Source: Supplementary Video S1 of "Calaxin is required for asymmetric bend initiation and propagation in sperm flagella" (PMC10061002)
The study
The authors test how calcium and calaxin, a calcium sensor on the outer arm dynein, affect flagellar bending in sperm of the ascidian Ciona intestinalis type A (C. robusta). Sperm are demembranated with Triton X-100, incubated with 1 mM caged ATP and reactivated by a 150 ms UV flash that releases ATP.

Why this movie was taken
To record flagella from before ATP release onward. The opening card reads pCa10_DMSO (low calcium, solvent control). The text also cites this video for pCa5 (high calcium) and for pCa10 with the calaxin inhibitor repaglinide (150 µM), so later clips may show these; which ones are included, and which the last frame belongs to, is unsure. Phase-contrast imaging, no fluorescent marker, single full-frame view with title card. Recorded at 200 frames per second, played at 0.05x. "UV" appears during irradiation; a clock is at lower left (last frame 00:00.89). Scale bar 20 µm.

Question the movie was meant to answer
How does the shape of the flagellum change over time after ATP is released under the labelled condition?

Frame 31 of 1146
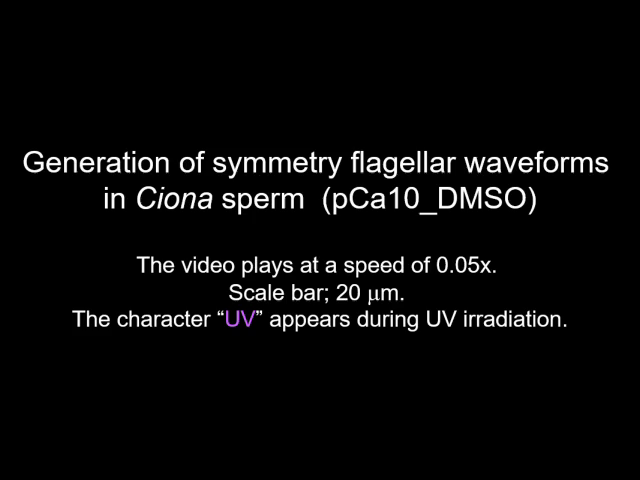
The system is the Ciona sperm axoneme, a 9+2 bundle of microtubules whose outer and inner arm dyneins use ATP to slide neighbouring doublets. Links between doublets and anchorage at the base turn sliding into bending, and bends travel from head to tip when dyneins on opposite sides of the axoneme alternate in activity. In live Ciona sperm, a calcium rise shifts the beat from near-symmetric to asymmetric, which lets the cell turn toward the egg's attractant; calaxin, bound to the outer arm dynein, is the sensor that links calcium to dynein output.

Triton has removed the plasma membrane here, so the bath sets calcium and ATP directly. Photolysis of caged ATP should start all the motors within a fraction of a second, exposing how the first bends form and settle into a beat. At pCa10, about 0.1 nM free calcium, calaxin should be essentially calcium-free, and DMSO serves as the solvent control for repaglinide.

No sperm is visible yet: the frame is a title card, which announces symmetric waveforms as the outcome. Before the flash the flagellum should be motionless, probably with its dyneins locked to the microtubules in rigor, but that remains to be seen.

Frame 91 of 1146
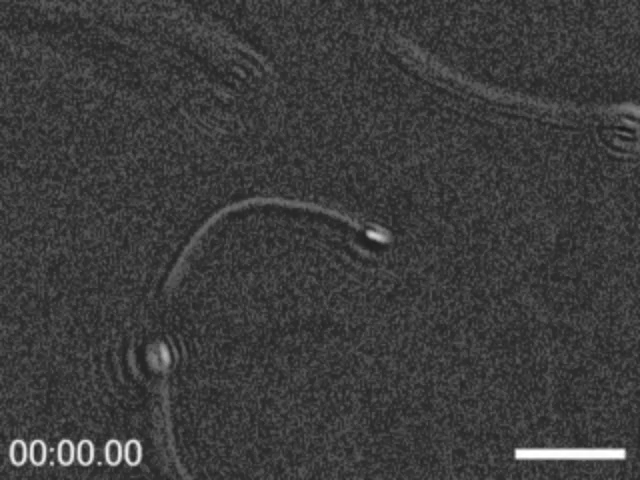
The axoneme is in its starting state, before ATP is released: the clock reads zero and no UV mark is shown, so the nucleotide should still be caged and the dyneins unfuelled. The in-focus sperm holds its flagellum, roughly 45 µm long, in one smooth arc that turns about 80° in a single direction from head to tip, with no opposing bend. A beating flagellum usually carries bends of both signs, so this is probably a passive resting shape, held by dyneins in rigor that crosslink the doublets. One frame cannot prove stillness, though.

The neighbouring flagella, where traceable, are gently curved too. The arc could reflect built-in axonemal asymmetry or the shape in which the flagellum stopped when its ATP was removed. Because calcium is very low, resting curvature need not mean calcium-bound calaxin. The first test after release is whether the dyneins add a reverse bend and balance this one-sided curve.

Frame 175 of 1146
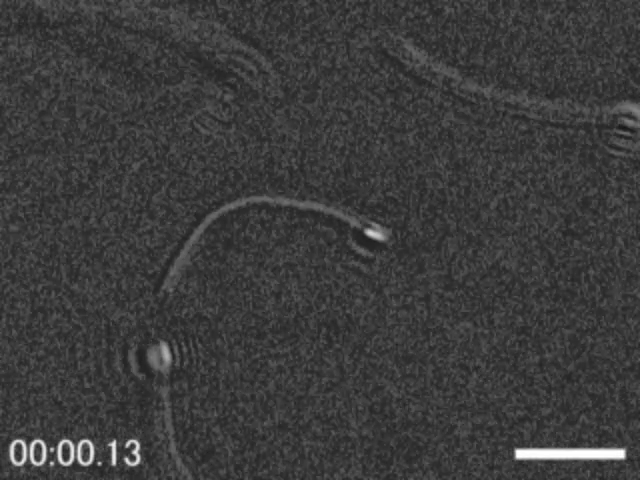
The axoneme is still at rest, which supports the earlier reading that the arc is passive. Through 0.13 s the in-focus flagellum keeps the same one-sided curve, with no reverse bend, no bend travelling toward the tip and no swing of the head, and the traceable neighbours hold their shapes too. Even a slow beat of 10–15 Hz would have passed through one to two full cycles in this interval.

No UV mark has appeared, so the dyneins probably still lack usable ATP, and any free ATP contaminating the caged stock is too scarce to drive visible bending. The lack of visible thermal wobble fits a stiff rigor axoneme, since in sea urchin sperm ATP-free dynein crosslinks stiffen the flagellum strongly. Adhesion to the glass could also steady it, and stillness alone cannot separate the two. This gives a stable baseline against which the first ATP-driven bend can be judged.

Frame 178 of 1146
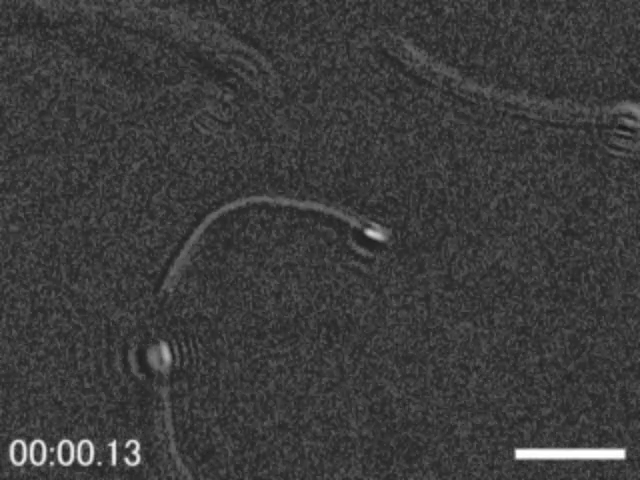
The axoneme has not visibly changed: the in-focus flagellum keeps its one-sided arc, the head stays put, and the neighbouring sperm hold their positions. The clock still reads 0.13 s and no UV mark is shown, so ATP is presumably still caged and the dyneins still unfuelled.

This adds little to the case for rigor. At 200 frames per second and 0.05x playback, the step covers about one camera exposure, roughly 5 ms at most, and may even repeat the same exposure. A flagellum beating at tens of hertz would shift noticeably in 5 ms, but if this is a repeat, the stillness is not independent evidence. The resting shape remains the reference for whatever bend the dyneins first produce.

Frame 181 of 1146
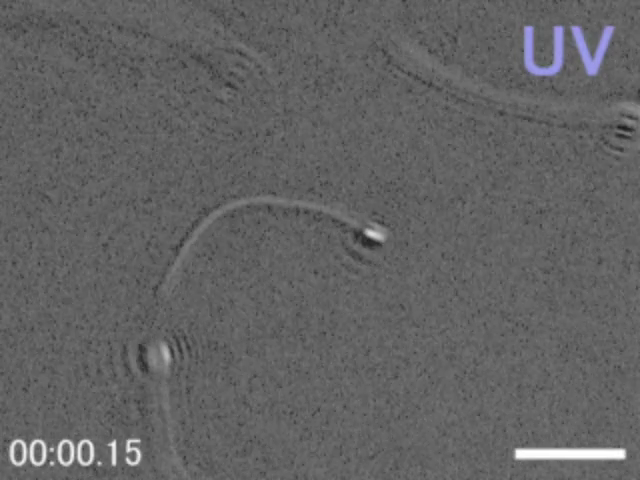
The axoneme has just entered the release phase: the UV mark is on at 0.15 s, so photolysis should now be freeing ATP around the exposed dyneins, but no motor response is visible yet. The in-focus flagellum keeps its one-sided arc from head to tip, and neither its head nor the neighbouring sperm shift appreciably. The brighter background is probably UV light reaching the camera, not a change in the cells.

This lag is expected. The flash lasts 150 ms, so ATP should build up gradually, and common caged ATPs release it only milliseconds to tens of milliseconds after absorbing light, more slowly at alkaline pH. ATP must then detach enough rigor dyneins for doublets to slide. Once ATP binds, detachment takes only milliseconds in dynein studied elsewhere, so ATP supply and coordination of many motors are the likelier limits. The unchanged arc also shows that UV onset alone does not straighten the flagellum at once.

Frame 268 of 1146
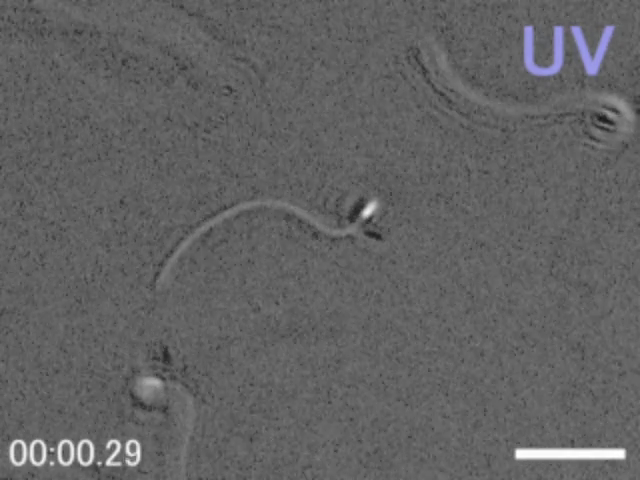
The dyneins now have enough ATP to bend the axoneme, and their first clear product is a reverse bend next to the head. The in-focus flagellum holds its resting arc until about 0.21 s, and its arc is slightly reshaped by 0.24 s. By 0.27 s the opposing bend appears near the head, and by 0.29 s it has deepened, making the flagellum S-shaped and swinging the head through about 80°.

The tens-of-milliseconds lag fits ATP building up until enough rigor crosslinks release and sliding becomes coordinated. Two out-of-focus neighbours also bend near their heads at about this time, so a shared ATP threshold is more likely than a local disturbance.

Probably dyneins on one side of the axoneme dominate first, and basal anchorage turns their sliding into this bend. The old arc flattens but persists along the distal flagellum, so bends of both signs now coexist. Alternation, propagation to the tip and symmetry remain unproven.

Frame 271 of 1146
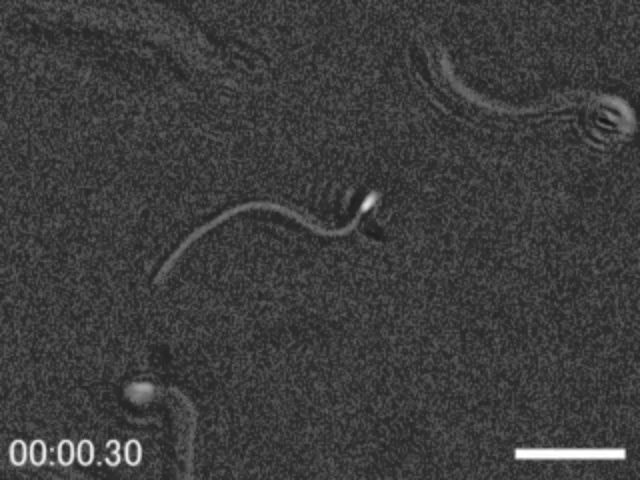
The flash has just ended, and the dyneins keep driving the bend tipward on the ATP already released. With the UV mark gone at 0.30 s, the in-focus flagellum's reverse bend holds at roughly 80°, barely larger than one exposure earlier, but the head has been carried a little further the same way. The lower neighbour's head has also shifted and its basal flagellum is more sharply bent, so activity continues in more than one cell. The abrupt darkening is only loss of UV light.

The boundary between the two bends now lies about 1 µm farther along the flagellum, near 15 µm from the head, while the distal end is straighter. Distance measured along the flagellum is not altered by movement of the whole cell, so this is a real, if small, tipward shift: probably sliding activity is spreading distally rather than the same stretch merely bending harder. No second bend of the original sign has clearly formed at the base, so alternation and symmetry remain untested.

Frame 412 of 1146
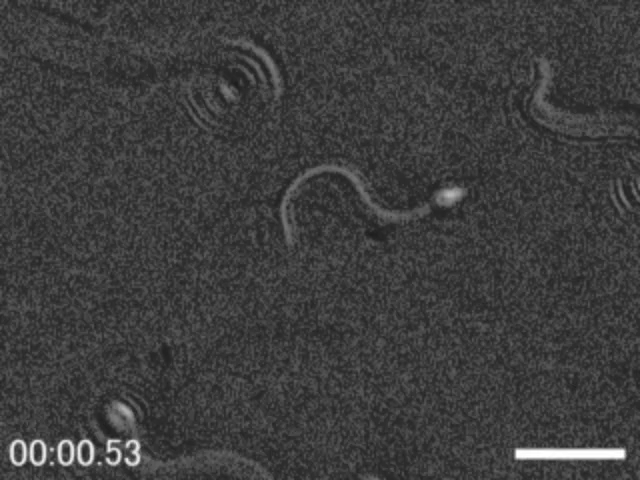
The dyneins now drive an alternating beat that propels the sperm. The first reverse bend travels down the flagellum: its distal boundary moves from about 15 µm from the head at 0.30 s to about 37 µm at 0.335 s, roughly 0.6 mm/s, and a bend of the original sign forms beside the head behind it. By 0.34 s the resting arc is gone. Bends of both signs then start near the head and run tipward in turn through 0.53 s, with one cycle taking about 75 ms, or 13 Hz. This supplies the missing evidence for alternation and propagation; opposing dynein sets are probably switching in turn.

The head advances about 15 µm in 0.23 s, along a fairly straight path, so firm adhesion is now an unlikely explanation for the earlier stillness. Fully formed bends of the resting-arc sign reach about 120–127° and opposite bends about 95–115°, so the beat is near-balanced with a small bias toward the resting sign. Near-symmetry is expected if calcium-free calaxin does not bias dynein output, although this control cannot isolate calaxin's role. Neighbours also keep reshaping, so the ATP already released still sustains activity well after the flash.

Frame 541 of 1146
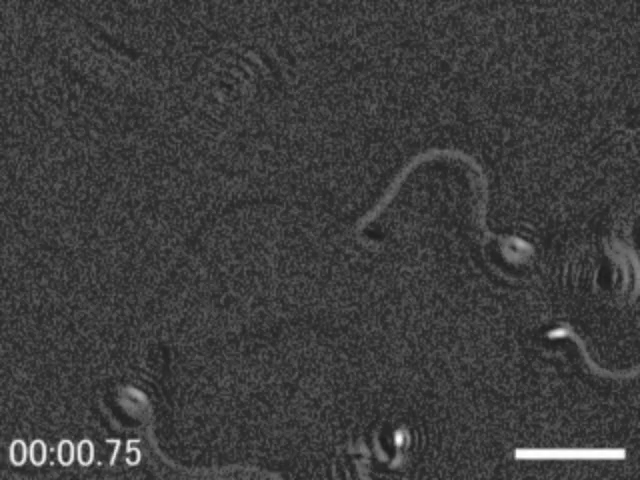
The dyneins now sustain a regular alternating beat that keeps driving the sperm forward. From 0.53 to 0.75 s bends of each sign form beside the head and run to the tip in turn, one cycle every 75 ms or so, about 13 Hz. The head advances about 16 µm, as in the preceding interval, so propulsion has not visibly weakened 0.45 s after the flash and the released ATP still suffices. A free-running beat near 13 Hz also means that each dynein set has only some 40 ms for its half of the cycle.

Averaged over whole cycles, the path is not perfectly straight: it curves gently, by about 10° per beat, in the sense expected if bends of the resting-arc sign are slightly stronger. Measured bends fit this, at about 120–145° for that sign and 115–125° for the opposite one. Low calcium therefore gives near-balanced rather than exactly balanced bending, perhaps because the axoneme has a built-in asymmetry, although defocus makes the angles approximate.

Other sperm swim into view, while the lower neighbour beats with little net progress, perhaps because it is partly attached.

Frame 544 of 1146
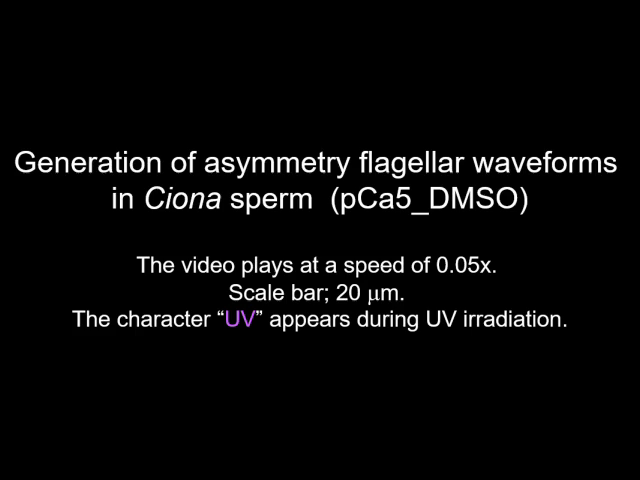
The experiment now moves to a second preparation, in which the axoneme's calcium sensors should be loaded before the dyneins receive ATP. No sperm is visible: the title card announces asymmetric waveforms at pCa5, about 10 µM free calcium and 100,000-fold above the first clip, again with DMSO. The low-calcium sperm was still beating when last seen at 0.75 s, so its beat was not seen to run down.

Because Triton has opened the cells, calcium-bound calaxin should be in place from the start. This clip therefore tests how asymmetry arises with the first bends, not how a beating flagellum switches mode. In earlier biochemical work, calcium-bound calaxin slowed microtubule sliding by outer arm dynein; acting unequally around the axoneme, it could let one bend direction dominate.

The key tests are whether the resting arc differs, and whether the first reverse bend forms, propagates and balances the opposite bend. Calmodulin and other sensors may also respond, so calcium alone cannot isolate calaxin.

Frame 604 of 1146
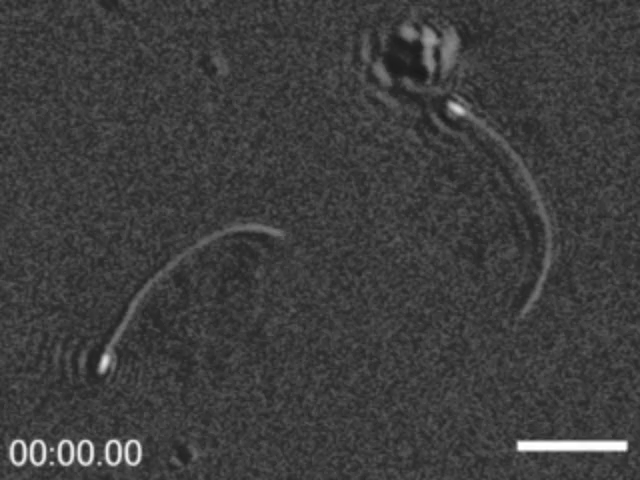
With calcium high but ATP still caged, the axonemes again begin in a one-sided resting arc. At clock zero with no UV mark, both in-focus sperm carry a flagellum a little over 40 µm long that turns about 80–90° from head to tip without a reverse bend. This is close to the arc at pCa10, so roughly 100,000-fold more calcium has not obviously changed the resting shape, although only a few cells are compared.

Calaxin is probably calcium-loaded already, but dyneins held in rigor could not turn that signal into sliding. If so, calcium's effect should emerge only once ATP lets the motors cycle. Both arcs curve in the same rotational sense, as a built-in axonemal asymmetry could produce if both cells lie the same way up, but two cells could match by chance.

Stillness is untested in this single view. One head lies beside a large out-of-focus body, so attachment there could later affect its swimming.

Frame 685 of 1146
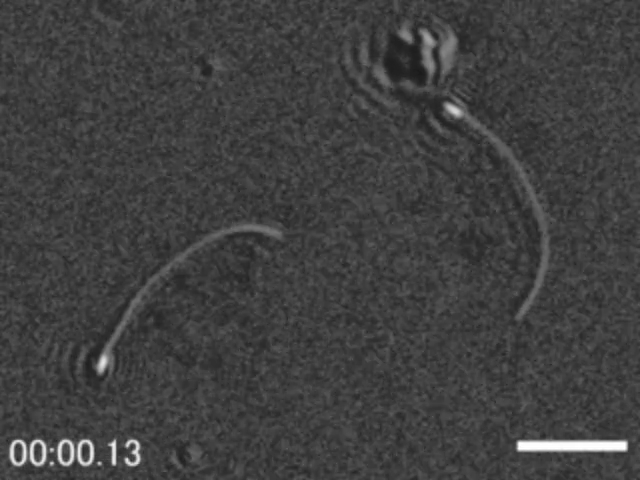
With calcium high but ATP still caged, the axonemes stay at rest, which answers the stillness question left open at clock zero. Through 0.13 s both sperm keep their one-sided arcs, with no reverse bend, no bend travelling toward the tip and no swing of the head. The whole cells shift by less than a micrometre in roughly the same direction without changing shape, so this is probably slow fluid or stage drift, not motor-driven swimming.

About 10 µM calcium therefore does not visibly bend or straighten the axoneme without released ATP in these two cells. This fits the idea that calaxin modifies dyneins that are already cycling and does not itself supply force, although its calcium binding cannot be seen here. With no UV mark yet, the rigor crosslinks are presumably still intact. The low-calcium clip showed a similar pre-flash rest, so any later difference in bending can be compared from a matched start.

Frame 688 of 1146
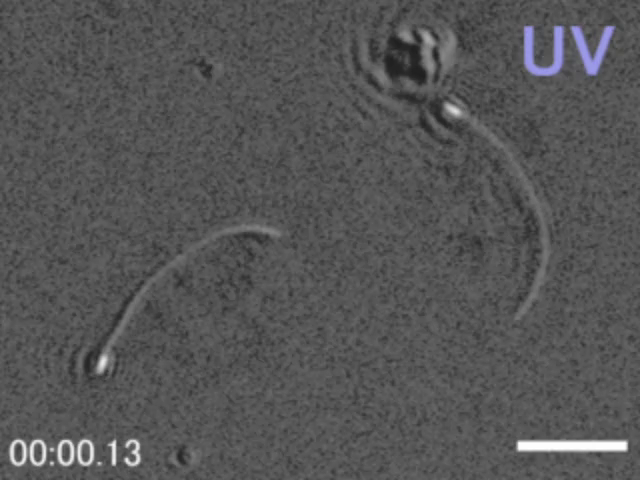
The axonemes have just entered the release phase at high calcium: the UV mark is now on with the clock at 0.13 s, so photolysis should be starting to free ATP around the exposed dyneins. Neither motor system has visibly responded. Both flagella keep their one-sided arcs from head to tip and neither head swings, as expected within about one camera exposure of UV onset, when little ATP has probably been released and most rigor crosslinks should still hold.

UV onset alone therefore does not reshape the flagellum at 10 µM calcium either. In the low-calcium cell, the arc was slightly altered about 0.09 s after UV appeared and a reverse bend was visible by about 0.12 s. If calcium-bound calaxin acts only on cycling dyneins, a similar delay followed by unequal bends is plausible; a clearly longer delay would suggest that calcium also hinders the start of sliding, although ATP release could vary between preparations.

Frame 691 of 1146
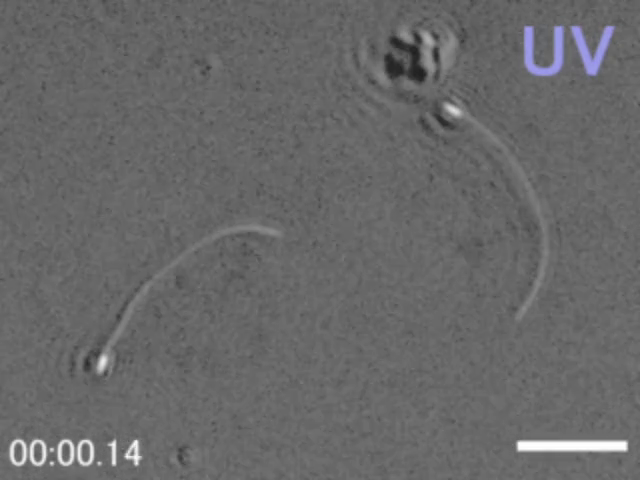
The axonemes remain in their resting arcs, with no motor response yet: from 0.13 to 0.14 s neither head swings, neither tip moves, and no reverse bend appears beside either head. The background had already brightened partway when the UV mark came on and now reaches its full level, so the light probably came on within that earlier 5 ms exposure, and photolysis has been running for only a few milliseconds.

With so little light delivered, little ATP has probably been freed, and most dynein crosslinks should still hold the doublets. Some dyneins may already be binding ATP and detaching, but scattered detachment without coordinated sliding would leave the shape unchanged. The stillness therefore says nothing yet about whether calcium delays or biases bending. In the low-calcium cell, visible bending took several tens of milliseconds after UV onset, so a similar silent period is expected here too.

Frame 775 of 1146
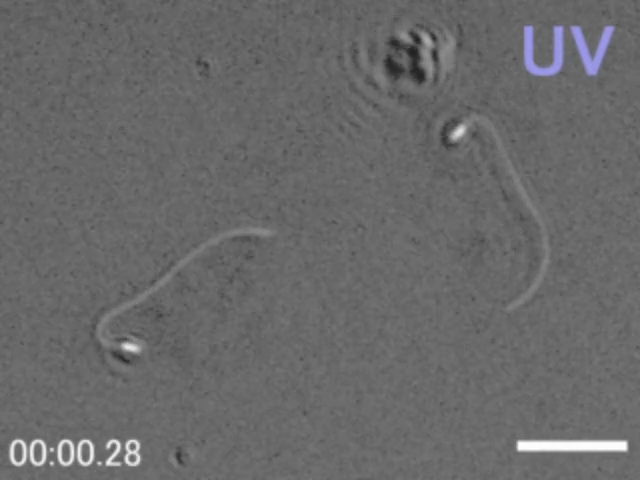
At high calcium, the dyneins' first large bend has the same sign as the resting arc, whereas the low-calcium cell made a reverse bend here. Both sperm stay at rest until about 0.21 s. The lower cell then makes a small reverse bend within about 15 µm of the head, which reaches only 20–25° at 0.235 s before the neck flexes the other way; the upper cell starts later, near 0.25 s, without a clear reverse bend first. By 0.26 s both proximal flagella have straightened, and by 0.28 s both are tightly hooked beside the head, swinging the heads by roughly 80–100°. The distal arcs persist, leaving two like-signed bends separated by a shallow reverse one.

The onset, about 70–100 ms after UV light appeared, gives no sign that calcium delays sliding. Calcium-bound calaxin probably slows sliding unequally around the axoneme, limiting the reverse bend and favouring the opposite one, although other sensors could contribute. Sustained asymmetry needs later cycles. The upper head has pulled about 4 µm clear of the large body, so firm attachment there is unlikely.

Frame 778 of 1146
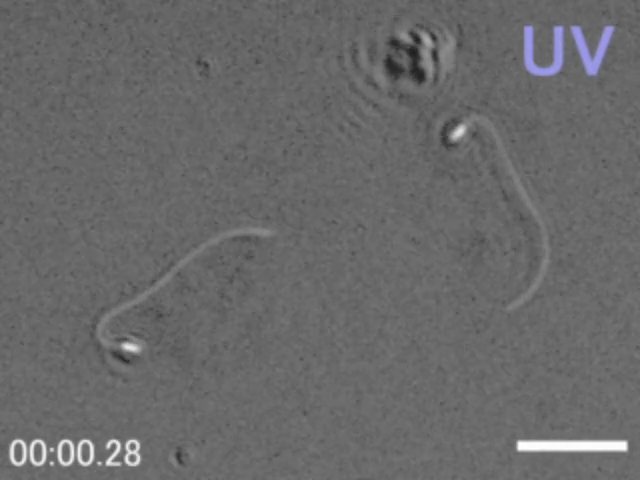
The axonemes show no new bending in this interval. Both sperm keep the tight hook beside the head, the shallow reverse bend and the like-signed distal arc. Even the fine background grain matches and the clock stays at 0.28 s, so this is almost certainly the same camera exposure shown again. It therefore does not show that the dyneins have paused or that high calcium has locked the flagellum in its hook.

The UV mark is still on, so photolysis is probably still adding ATP, and the motors should keep cycling. What remains open is what happens to the hook. If it travels tipward and a weaker reverse bend follows it from the base, calcium would be biasing an otherwise alternating beat. If it stays beside the head, calcium would instead be hindering propagation or the switch between opposing dynein sets.

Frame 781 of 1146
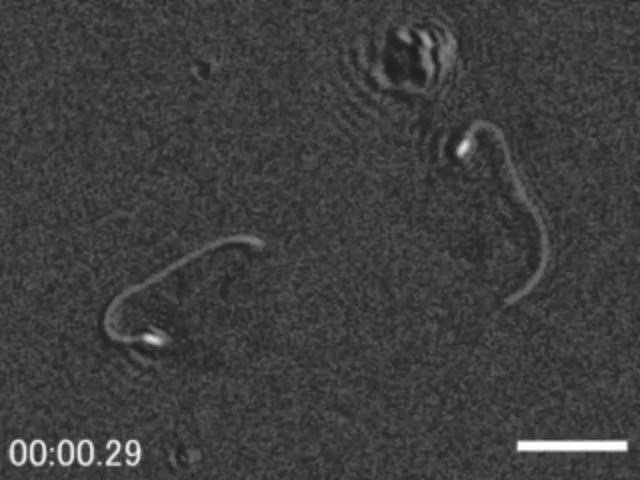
The dyneins keep enlarging the hook after the UV mark disappears, and the hook now starts to move off the base, so the motors are running on ATP already released. In both sperm it is a broader U, with its crest a micrometre or more further from the head along the flagellum. A straighter stretch now separates head and hook in the lower cell, and the upper head has swung further round the same way. The abrupt darkening is only loss of UV light.

The most probable reading is that active sliding is spreading tipward, with basal sliding levelling off. This favours propagation over a hook fixed at the base, but a bend still gaining length also shifts its crest, so one camera step cannot settle it. The reverse bend beyond the hook is not gaining strength: in the lower cell it has faded from about 15° to only a few degrees, and in the upper it stays near 10–15°. The opposing dyneins have therefore not kept this first reverse bend going as the hook advances behind it, and no new reverse bend has formed beside either head. Calcium's bias persists, but whether opposing dyneins will switch on, and how strongly, is untested.

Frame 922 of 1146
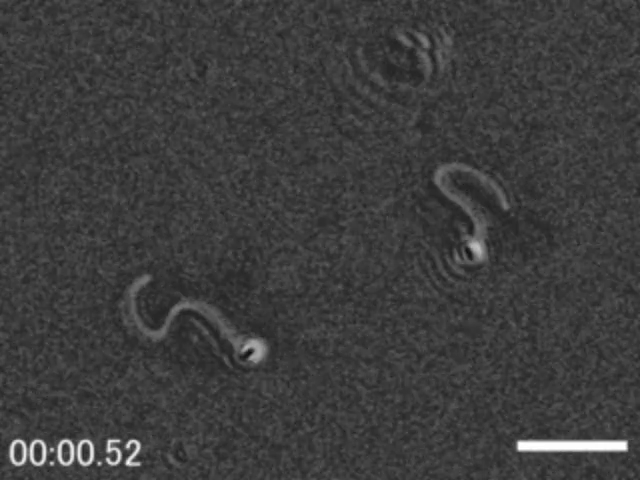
At high calcium, the dyneins settle into an alternating but lopsided beat that turns the sperm. Between 0.29 and 0.33 s the first hook leaves the base and merges with the distal arc, while a reverse bend forms beside both heads. Calcium has therefore blocked neither propagation nor the switch between opposing dynein sets. A new hook of the resting-arc sign then forms beside the head at about 0.38 and 0.47 s in the lower cell and at about 0.395 and 0.495 s in the upper, so the beats run near 11 and 10 Hz. These bends grow to about 160–240°, with reverse bends of roughly 50–90° between them in most cycles.

Compared with the hook beside the head, the lower flagellum's axis rotates about 75° from 0.29 to 0.47 s and the upper's about 55° from 0.29 to 0.495 s, both in the same sense, unlike the much straighter low-calcium path. This resembles the turning that calcium permits in live sperm. Calcium-loaded calaxin probably restrains sliding in one phase of each cycle, but only blocking it would separate it from other sensors. Defocused heads suggest rolling or tilting, so late bend angles are approximate.

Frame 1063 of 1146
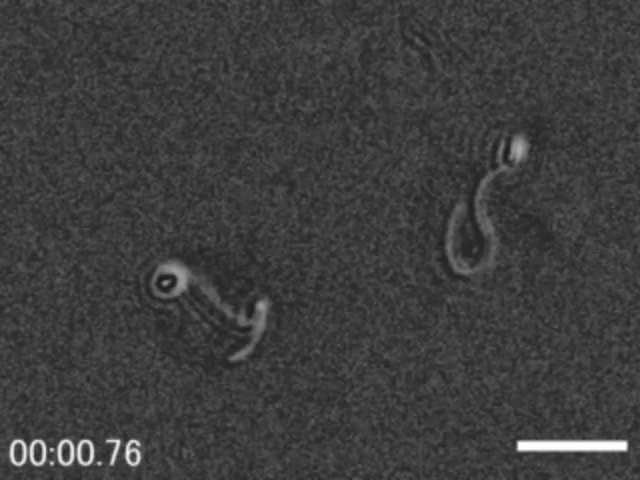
The dyneins sustain the lopsided beat, and it steers both sperm around tight curves. Between 0.52 and 0.76 s the lower cell's long axis turns by roughly 150°, so it now heads almost opposite to its direction at the start of the interval. The upper cell, compared in like looped shapes, turns by about 140°, in the same sense. Each head ends some 20 µm from where it began, so the motors still generate thrust nearly half a second after the flash.

Large bends of the resting-arc sign, near 180°, form beside the head and run tipward behind weaker reverse bends in every cycle, so the asymmetry is not a start-up transient. Hooks recur in the lower cell at about 0.56, 0.63 and 0.71 s, near 13 Hz, and in the upper at about 0.60 and 0.70 s, near 10 Hz. Each beat thus adds a turn of some 30–100°, far more than at low calcium. Calcium-loaded calaxin probably renews this bias each cycle, although other sensors are not excluded. Earlier I suspected rolling; the constant turning sense argues against a complete flip, but the lower flagellum's kinked, foreshortened look at 0.60 and 0.76 s suggests tilt or out-of-plane bending, so the bend angles are approximate.

